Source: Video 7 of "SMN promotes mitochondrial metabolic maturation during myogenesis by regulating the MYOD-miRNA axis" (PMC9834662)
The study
The authors ask what SMN, the protein deficient in spinal muscular atrophy, does in skeletal muscle cells. They use cell lines, human iPSCs and muscle stem cells from neonatal mice, either wild type or the Δ7-SMA disease model, and test microRNA supplementation in the Δ7-SMA cells.

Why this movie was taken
It is the wild-type control in a set comparing the motion of cultured myotubes. Muscle stem cells, here from the gastrocnemius (inferred from the linked figure panel), were grown on Matrigel and switched to 2% horse serum for about 3 days to form myotubes. Moving images were acquired with a Sony SI8000 motion imaging system under continuous square-wave electric stimulation (25 V). This is the raw capture, a single greyscale panel that appears to be label-free transmitted light; no fluorescent marker is described. A separate movie holds the motion analysis. Frame interval, pulse timing and scale are not given; a tiny mark at top left is unreadable.

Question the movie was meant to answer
What motion, if any, do wild-type myotubes show under electrical stimulation, and where in the field?

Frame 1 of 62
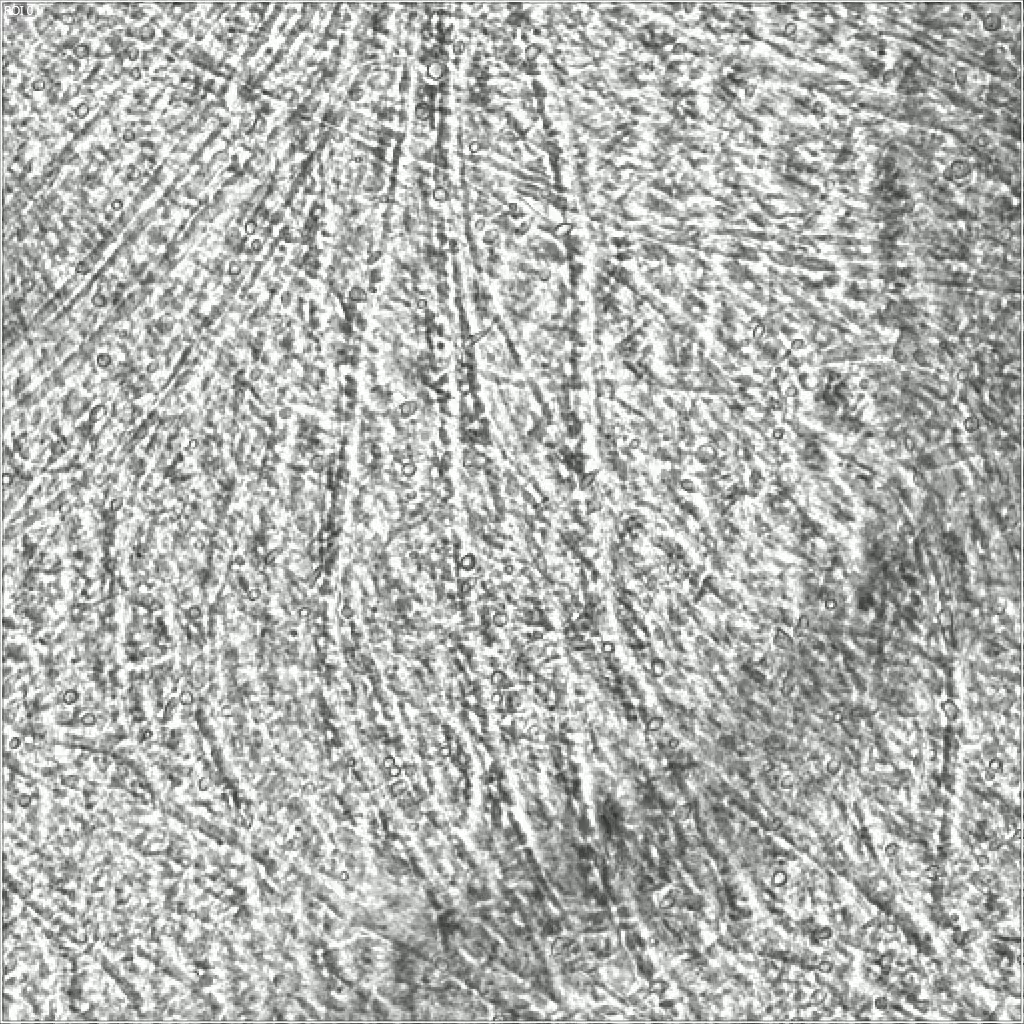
Muscle stem cells taken from a wild-type neonatal mouse have differentiated here into a dense sheet of myotubes. Lowering the serum drives myoblasts out of the cell cycle and lets them fuse into long multinucleated cells. Many now lie as parallel-sided strands, fanning out from a shared region at one edge of the field and curving together further down, which suggests that neighbours aligned as they fused. The shorter, mottled cells between them are probably unfused myoblasts or thin myotubes, and the small round bodies are probably dead or detached cells. Nuclei and sarcomere striations cannot be resolved in this label-free view.

In mature enough myotubes, an electric pulse depolarises the membrane. The voltage sensor Cav1.1 then opens RyR1, calcium leaves the sarcoplasmic reticulum, and troponin lets myosin pull on actin; SERCA pumps the calcium back and the cell relaxes. The culture has no motor neurons added, as far as described, so any pulse-driven twitch would test the muscle's own machinery, the baseline against which SMN-deficient cells are judged.

The myotubes are elongated and appear attached, but one frame cannot show whether they are resting or mid-twitch. Shape alone does not prove contractile competence; repeated shortening and recoil in later frames would.

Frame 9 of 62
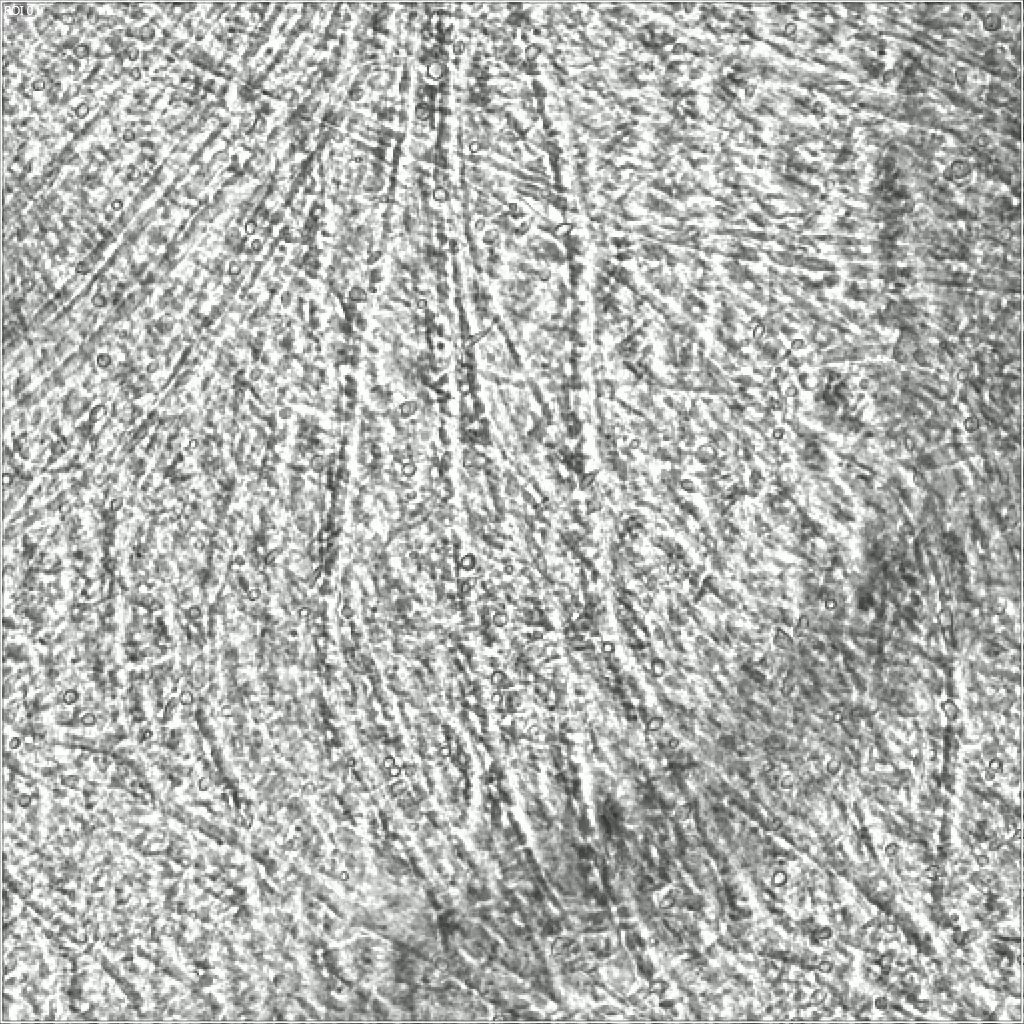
The myotubes probably begin the recording still relaxing from a contraction. Over the first five frames the oblique fan and the long and curved myotubes below it ease back by a very small distance, at most about one two-thousandth of the field's width, and then hold still to frame 9. The curved cells settle outward, away from the inner side of their bend, which is how a curved cell would return as it lengthens again.

If so, SERCA is clearing calcium back into the sarcoplasmic reticulum and troponin–tropomyosin is again blocking myosin. The evidence is weak: the contraction itself is not in the recording, and the steps are so even that video encoding may have smoothed them. The stillness from frame 6 is not firm proof of rest either, because these frames are stored almost as repeats and a small twitch could be lost. The strands, their branch points and the round bodies keep their arrangement, so the sheet stays well attached.

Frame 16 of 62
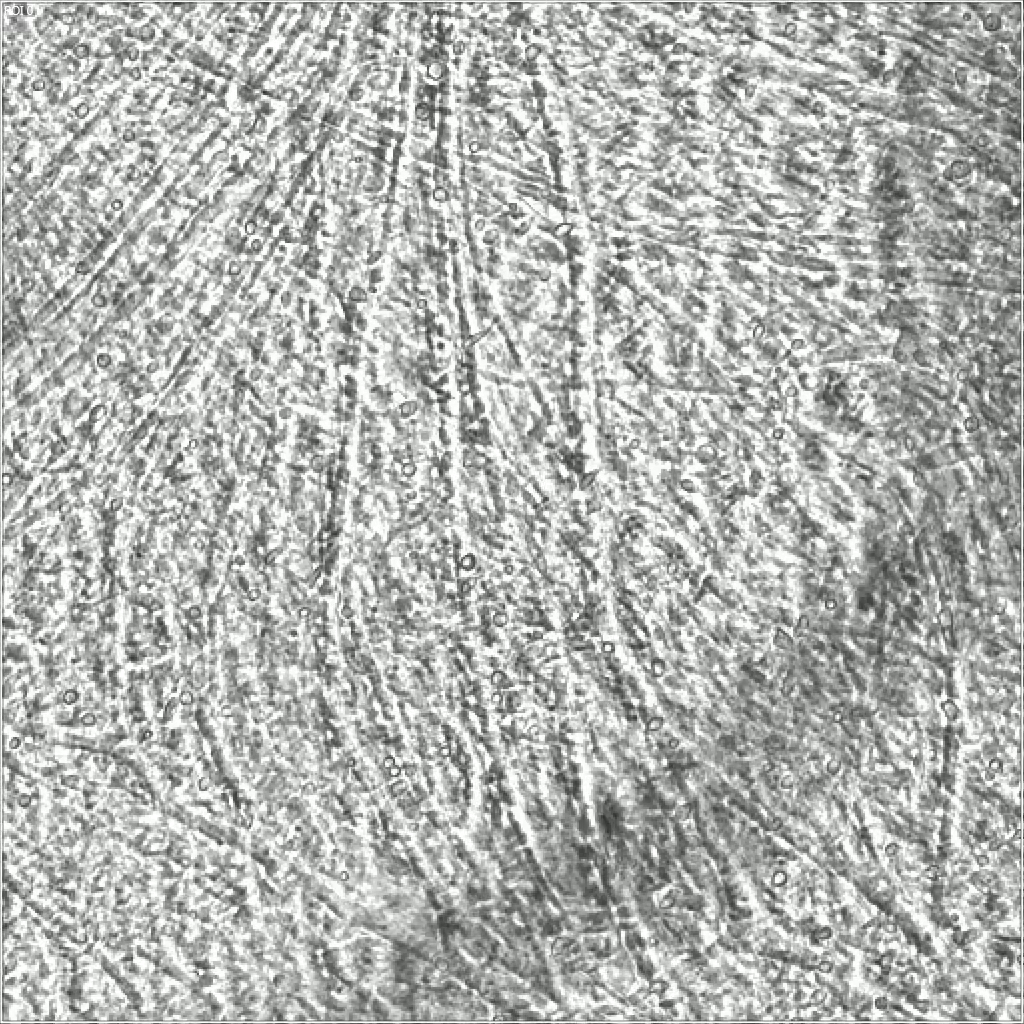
The curved myotubes below the fan start to contract at frame 16. Up to frame 15 they only creep slightly. Then several separate strands shift together toward the inner side of their bend, by two to four ten-thousandths of the field's width. A curved cell held at both ends is pulled toward the straight line between them when it shortens, so this is the movement expected of myosin pulling, probably after a pulse released calcium from the sarcoplasmic reticulum.

The simultaneous start in separate strands favours one shared trigger, or cells mechanically tied together, over unrelated spontaneous twitches. Drift of the dish is unlikely, since much of the sheet toward the opposite edge hardly moves. The shift is too small to catch by looking from frame to frame, and one frame cannot show whether it will recoil. The pulses are not marked, so the link to stimulation is an inference.

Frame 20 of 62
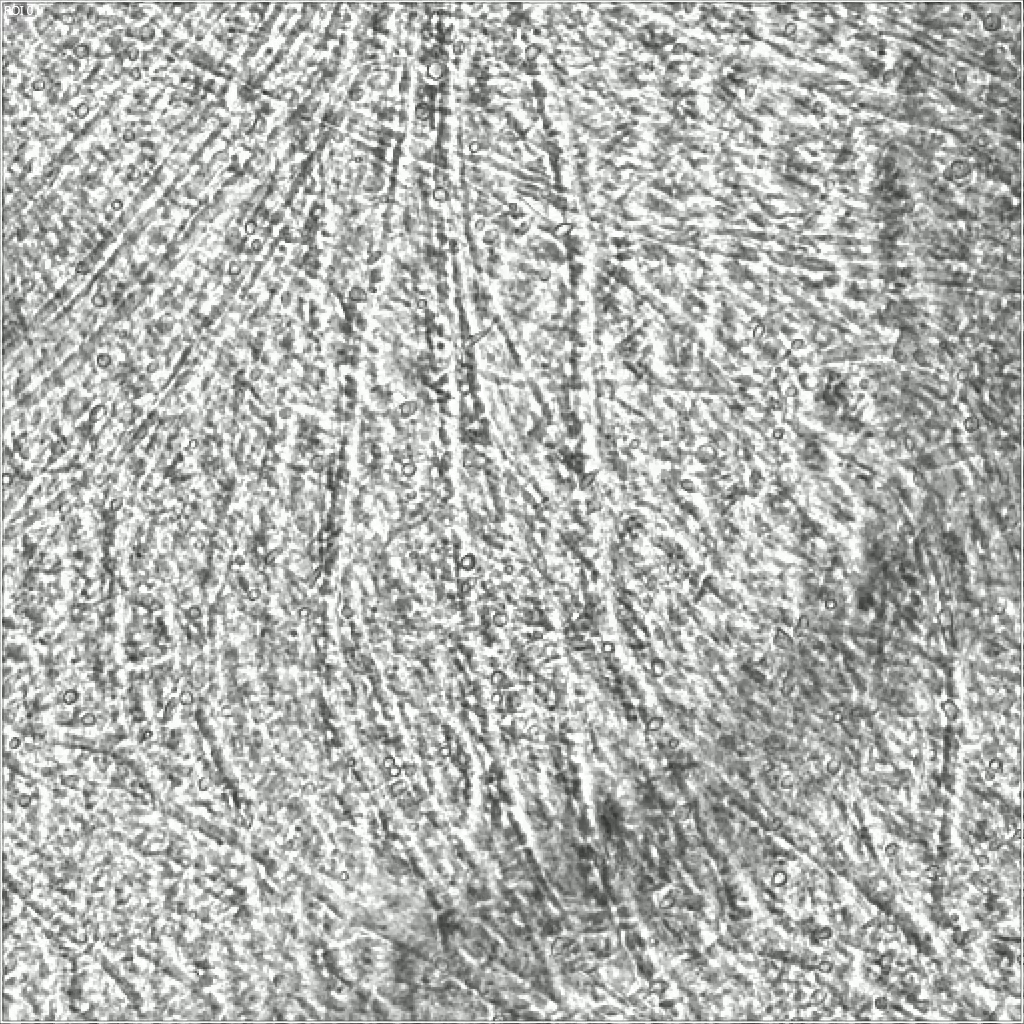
The curved myotubes complete a twitch: they are displaced furthest at frames 17–18 and are back near their starting place by frame 20. The movement is toward the inner side of their curve and then outward again, at most about one two-thousandth of the field's width. Recoil is what separates this from crawling or drift. It fits calcium release and myosin pulling, followed by calcium uptake through SERCA and relaxation, though calcium itself is not reported here.

The long, straighter myotubes running up toward the fan shift slightly at the same time, and a few strands near the opposite edge move the other way, toward the curved cells. The sheet is therefore drawn inward from both sides. Some of these cells may be contracting and others simply tugged. The full return shows no contracture, in which calcium would stay high and the cells would remain short.

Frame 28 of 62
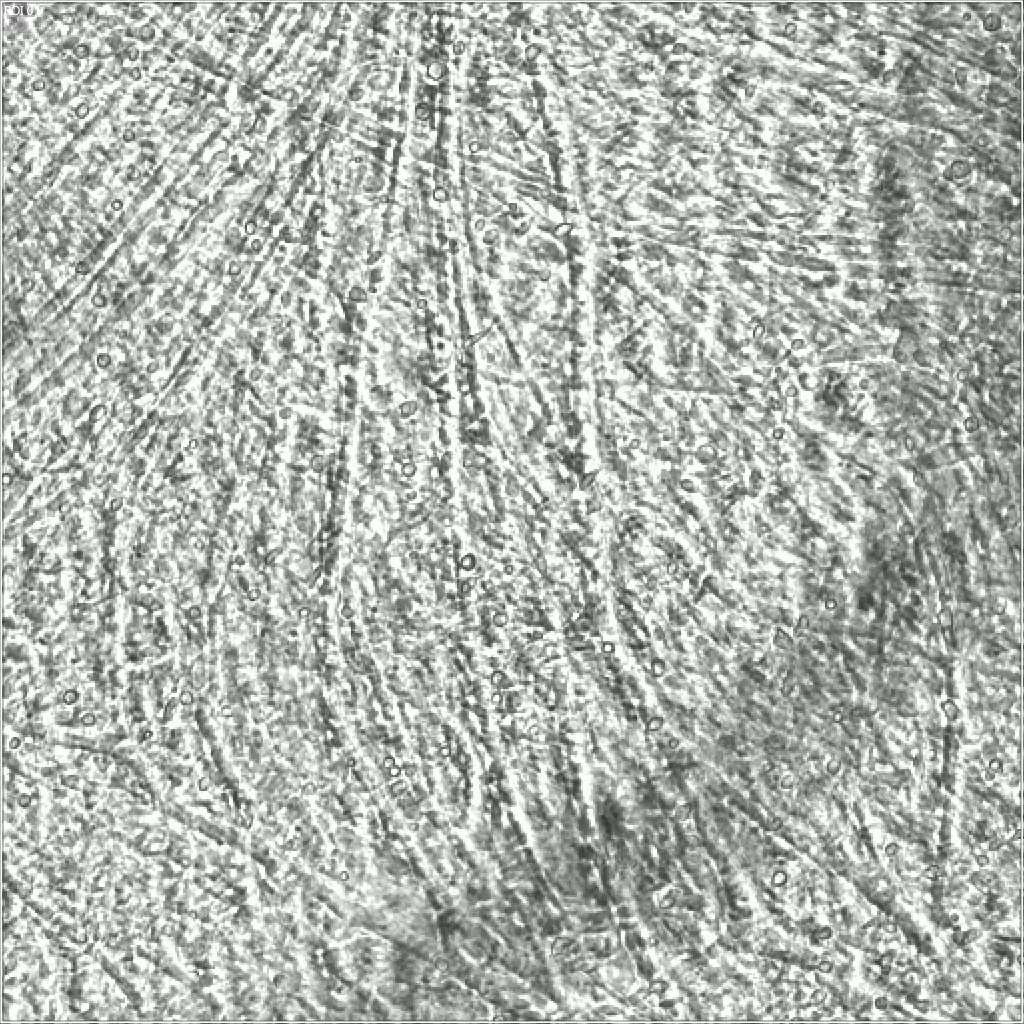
Some of the curved myotubes twitch again around frame 23, more weakly and in a smaller area than at frames 17–18. The strands on the inner side of the bend are displaced by about three to four ten-thousandths of the field's width and are back by frame 25. The cells on the outer side and the fan move less or not clearly. By frame 28 the sheet is again close to its resting position.

A weaker, more local response could mean that only the most excitable or most mature myotubes fired. They may have been beating by themselves between pulses, or a pulse may have reached threshold in only some cells. In C2C12 cultures a few myotubes do contract without stimulation once multinucleated (PMC3534077). Video compression may also have hidden small movements elsewhere. The quick return suggests that SERCA still empties the cytosol of calcium promptly.

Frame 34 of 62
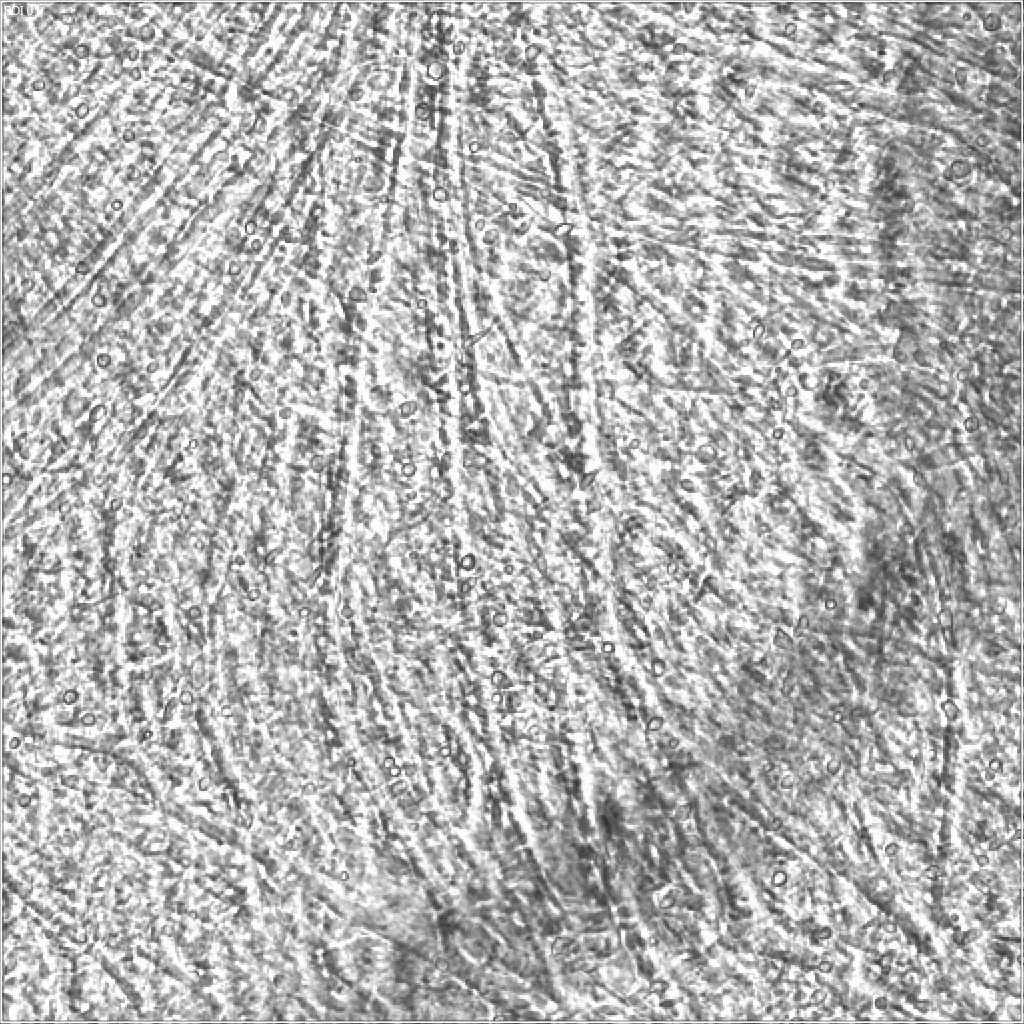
The myotubes reach their widest contraction so far at frame 34. A small local movement of the inner curved strands comes at frame 29. The whole curved group then shifts at frame 32 and moves further inward at 34, by about six ten-thousandths of the field's width at the most mobile places. Over a third of the sheet is now measurably displaced.

The directions show how the force is shared. The curved myotubes move toward the inner side of their bend, strands near the opposite edge move the other way to meet them, and the cells between barely move, perhaps because the pulls cancel there. The long straight myotubes also shift, while the fan moves much less. Firm ends, pulling along a straight course without sideways bowing, or weaker contraction could each explain the quieter fan. The large movement comes about 16–17 frames after the one at frames 17–18, which hints at an external rhythm, although the pulse times are not given.

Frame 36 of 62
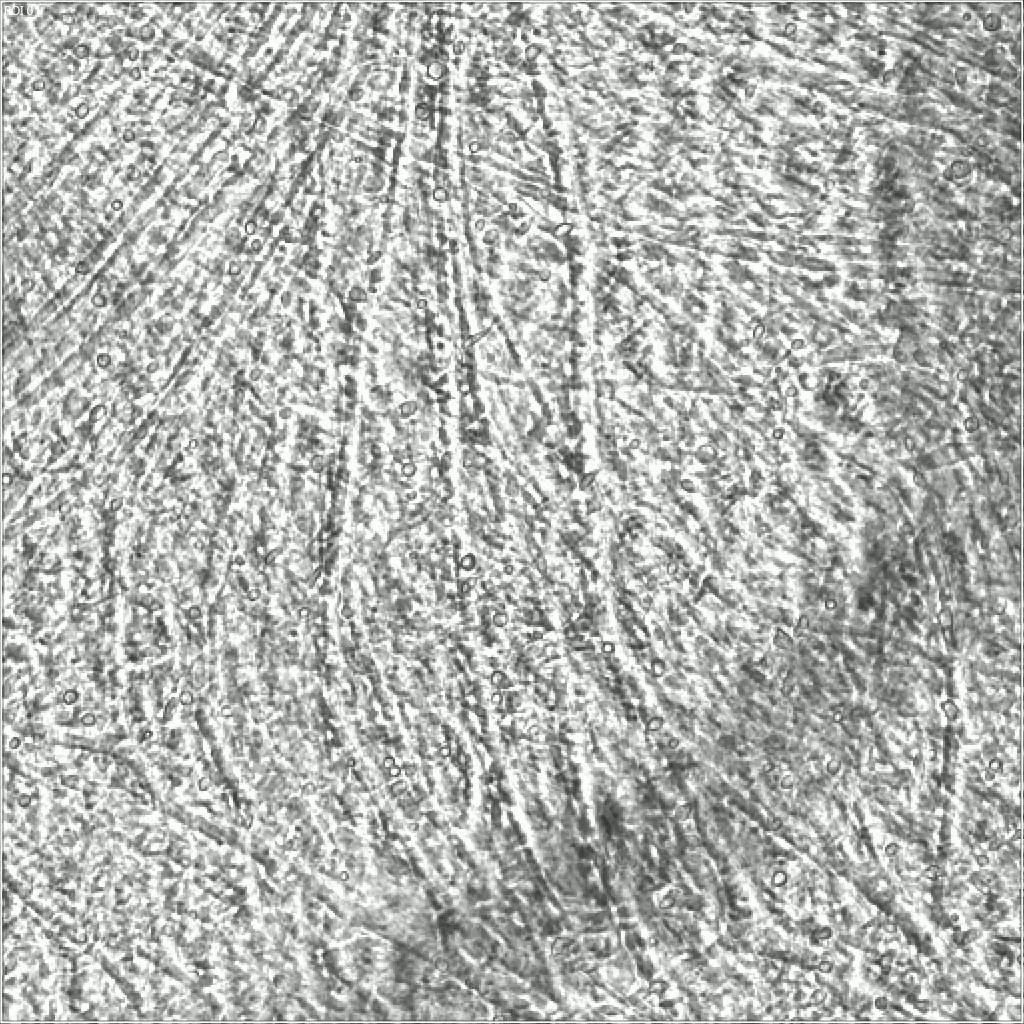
The curved myotubes are relaxing here. From their widest displacement at frame 34 they return about halfway at frame 35 and are back at their resting position by 36. They swing outward, away from the inner side of their bend, while the strands near the opposite edge move back the other way. The reversal across the sheet marks it as recoil after a twitch, with the stretched cells and matrix pulling the myotubes out again as myosin lets go.

In muscle generally, this step needs SERCA to lower cytosolic calcium so that troponin–tropomyosin covers the actin sites again. The streakier look of the cytoplasm at this moment goes with the return movement and with video encoding, and does not mark the start of a contraction. That the cells regain their starting place within two frames argues against a sustained contracture, and against slippage of their attachments to the Matrigel.

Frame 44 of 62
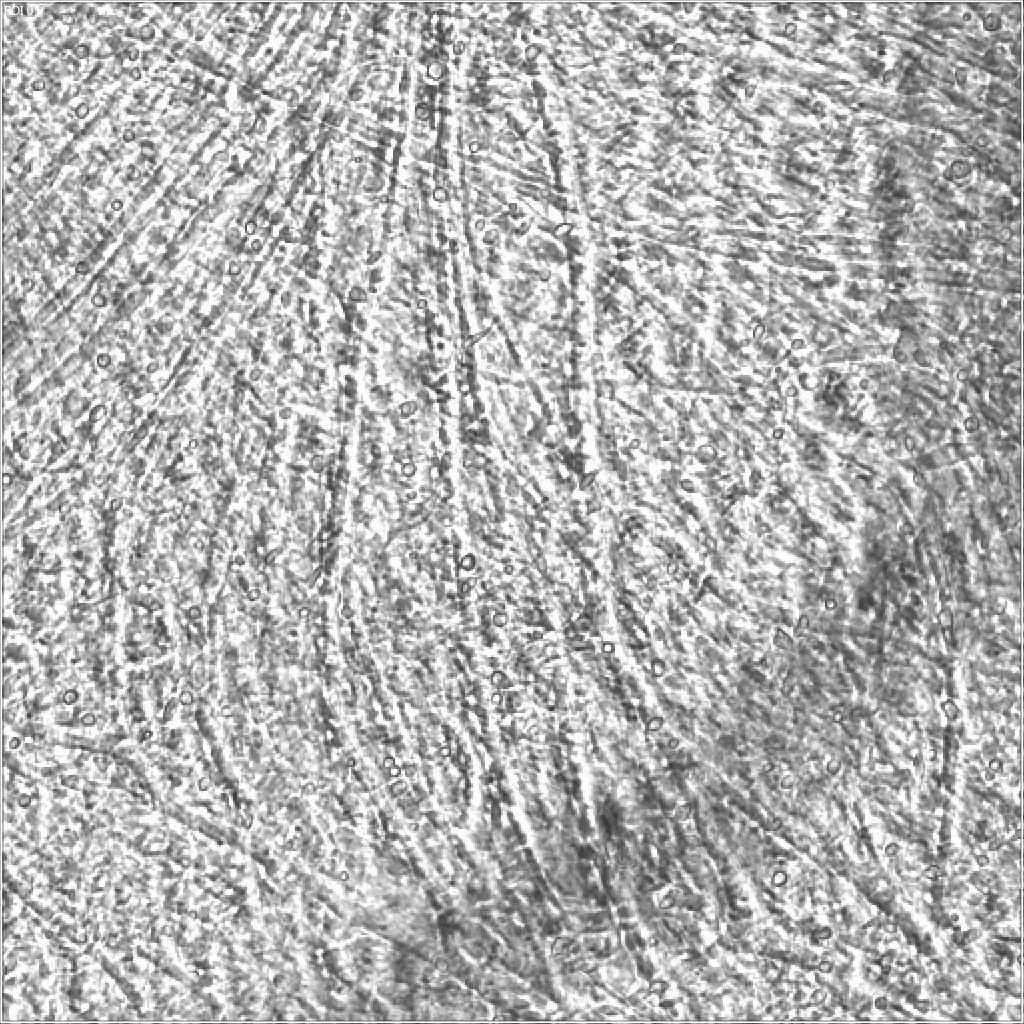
The inner curved myotubes make another small twitch, at frames 40–41, and are back by 43. They shift toward the inner side of their bend by up to about one two-thousandth of the field's width, and the strands near the opposite edge again move to meet them. The outer curved strands move less, and the long straight myotubes hardly at all, so this contraction is more limited than the broad one that peaked at frame 34.

The same cells respond again, about six frames after that peak. Repeated release of calcium and refilling of the sarcoplasmic reticulum would allow this, and it suggests that these myotubes are the more excitable or more mature ones, or that they are less firmly anchored and so show their shortening more. The movement alone cannot separate these. By frame 44 the curved cells are relaxed and keep their course and spacing, with no lasting shortening.

